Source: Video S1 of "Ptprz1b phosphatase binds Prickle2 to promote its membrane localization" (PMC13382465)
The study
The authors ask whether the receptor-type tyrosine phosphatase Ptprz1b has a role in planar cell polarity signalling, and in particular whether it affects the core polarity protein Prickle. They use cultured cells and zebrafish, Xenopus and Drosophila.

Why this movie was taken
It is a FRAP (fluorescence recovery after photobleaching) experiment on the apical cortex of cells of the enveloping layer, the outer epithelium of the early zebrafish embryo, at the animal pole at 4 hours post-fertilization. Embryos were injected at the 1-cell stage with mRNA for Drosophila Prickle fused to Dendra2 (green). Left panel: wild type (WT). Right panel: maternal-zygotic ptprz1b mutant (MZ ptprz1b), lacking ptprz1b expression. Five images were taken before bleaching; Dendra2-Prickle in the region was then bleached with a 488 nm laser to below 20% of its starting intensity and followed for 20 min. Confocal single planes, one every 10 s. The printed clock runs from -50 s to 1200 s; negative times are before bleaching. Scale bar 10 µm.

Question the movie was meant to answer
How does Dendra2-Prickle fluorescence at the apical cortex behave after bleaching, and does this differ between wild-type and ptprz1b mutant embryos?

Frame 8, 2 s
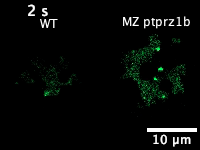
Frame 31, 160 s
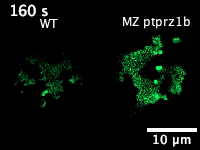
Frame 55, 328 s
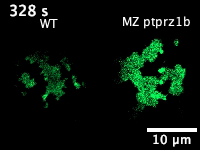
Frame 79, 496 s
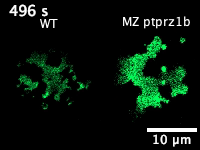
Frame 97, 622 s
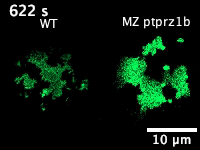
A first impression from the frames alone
Both genotypes recover by the same fold on the same time scale; the mutant's larger signal is mostly set within seconds of bleaching. In the frames the mutant regains far more visible signal. However, the notes' estimates make it about four times brighter at 2 s, and about three to three and a half times brighter from 23 s to the end. Each panel rises about 2.5-fold by 160 s and reaches half of its own gain at about 5-6 min. Stronger stable binding in wild type should flatten its curve relative to its own start, and no clear flattening is seen. Inference: this pair fits a different amount of exchangeable or unbleached Prickle with similar off-rates. Ptprz1b might then change how much Prickle is recruited rather than how tightly it is held, or the panels may simply differ in expression or bleach depth. Saturation before bleaching hides which.

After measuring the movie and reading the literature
Equal-fold recovery holds only for one pair
In this movie one normal and one mutant fish cell regain a bleached polarity protein by about the same displayed fold, but the paper's averages of 15 cells each start level and rise further in the mutant, over a similar time course.

Prickle is a cytoplasmic polarity protein that must be held at the cell cortex. The movie bleaches tagged Prickle in one wild-type and one ptprz1b mutant zebrafish cell. The first reader saw both recover by the same fold, with the mutant's excess mostly set within seconds, and inferred more exchangeable Prickle with similar off-rates.

The tests that would decide this, unsaturated raw curves matched for expression and bleach depth, cannot be run here.

For this pair the displayed equal fold is there. From the first five to the last five images the panel sum rises 5.5-fold in wild type and 5.4-fold in the mutant, and 4 of 4 fixed-region measures agree within 16%. The sum ratio is 4.65 at 2 s and 2.6-3.8 later. Thresholded measures disagree in both directions, and clipping makes the true folds unrecoverable.

The genotypes do not behave this way. In Fig. 7D, means of 15 cells each start at 0.079 and 0.082 and end at 0.168 and 0.224: folds of 2.1 and 2.7, gains differing 1.6 times. About 10 of 15 mutant cells have a lower immobile fraction than every wild-type cell; about 5 of 15 overlap. This meets the reader's own refutation test. Random pairs drawn from the published means and spreads match in fold within 15% in 9-28% of draws, so an equal-fold pair needs no special cause. The early gap does: clipping alone gives 1.02-1.06, and random pairs reach 4.65 in 0.3-14%. A difference in bleach depth, brightness, focus or panel scaling is likely, but untested.

One part survives. Scaled to their own gain, the mean curves nearly coincide (half-times 382 and 340 s; one time constant is enough). 'More in a similar time' fits Fig. 7D better than 'faster'; the Methods describe no rate fit.

This does not show equal off-rates. Fig. 7D falls about 4-7% over five pre-bleach images, with no described correction. A model with different off-rates and shared imaging loss fits as well as one with equal off-rates and different mobile fractions. Against it, unclipped pixels in this movie show no such fall, though they are noisy. Mechanism is untested.

Nearest known result: for Frizzled, the unstable fraction changes without half-life. What would be left as new is only the same shape for Prickle without Ptprz1b, and that is uncertain. Verdict: real in one displayed pair, not a property of the genotypes; interpretation not supported.

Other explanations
1. Reader: more exchangeable or unbleached Prickle, similar off-rates, recruitment rather than holding. 0.1 as stated. For: 4 of 4 fixed-region folds in the pair; Fig. 7D curves differ by one factor (1.62, rms residual 0.005) and a shared tau is enough. Against: level start and unequal folds in 15 v 15 cells; lower immobile fraction (medians about 0.92 and 0.82); a larger exchangeable share is itself weaker retention. A different construct and stage (mEGFP-Pk2b, 80% epiboly, 80 v 75 cells) shows less, not more, membrane Prickle in the mutant (p = 0.032). The needed test (unsaturated, expression-matched raw curves) cannot be run.

2. Paper: weaker retention in the mutant. 0.55, rate and fraction not separated. For: 1.6x gain from a level start. Against: no rate fit or plateau; 15 cells come from 5 embryos, tested as cells; about 5 of 15 MZ cells overlap WT.

3. Shared time course set by imaging loss. 0.35. For: Fig. 7D falls about 4% (WT) and 7% (MZ) over five pre-bleach images, 0.001-0.0016 per s; the complete FRAP Methods describe no acquisition-bleach correction; fully exchangeable Prickle with off-rates 2.6e-4 and 3.7e-4 per s plus shared loss fits as well (rss 0.000259) as equal off-rates with different mobile fractions (0.000260). Against: values read by eye; unclipped pixels in this movie show no decline (WT 92 to 92, MZ 85 to 99, noisy); initial loss may be photoswitching. Not tested on raw data.

4. Clipping alone makes the early gap. 0.05: simulations above are against it.

5. New synthesis, photoswitching, or cortex moving in the single plane. 0.2 as a contributor, untested. MZ pixels near zero in its pre-bleach mask rise from 0.11 to 0.35.

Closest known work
Nearest opened: PMC3094756 (Strutt 2011, passages). Drosophila Fz FRAP: blocking dynamin raised the unstable fraction with no significant change in half-life (20 v 25 s, 23 v 20 s). Same: amplitude changes without a time change. Differs: Fz at junctions, seconds, acquisition bleaching corrected, half-life below sampling interval. What is left as new: only that Fig. 7D shows this shape for Prickle in a ptprz1b mutant, and that is uncertain.

PMC13382465 (source, opened): same experiment; larger recovery and lower immobile fraction; rate and fraction not separated.

PMC5628951 (opened, passages): Fz-EGFP stable amount in pk and other mutants; warns that bleaching much of the cell pool overstates stability. Differs: protein, bleach shape.

PMC6231328 (opened, passages): EGFP-Pk less stable next to dsh-mutant cells, with unbleached regions as bleaching control. Differs: no Ptprz1.

PMC6115189 (opened, passages): Xenopus Prickle2 recovers less at shrinking junctions. Differs: junction behaviour, not a phosphatase mutant.

PMC4446327 (opened, passages): wrong order of FRAP scaling and photofading correction gives wrong results. Method paper.

PMC4169462 (abstract only): photoswitching artefacts in FRAP.

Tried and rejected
My first claim, that the equal fold is a display effect: dropped, because 4 of 4 fixed-region measures agree within 16% and clipping of population means gives a start ratio of only 1.02-1.06. Fixed pre-bleach mask for timing: MZ signal leaves the mask and tau falls to 181 s. Recovering true folds by censored estimation: unknown black offset leaves WT anywhere from 25x to 2.4x. Imaging loss from unclipped pre-bleach pixels: five noisy images, no decline seen. Colour channels to see above saturation: no steady relation to green, so not usable. 80th percentile of the panel: WT starts at zero.

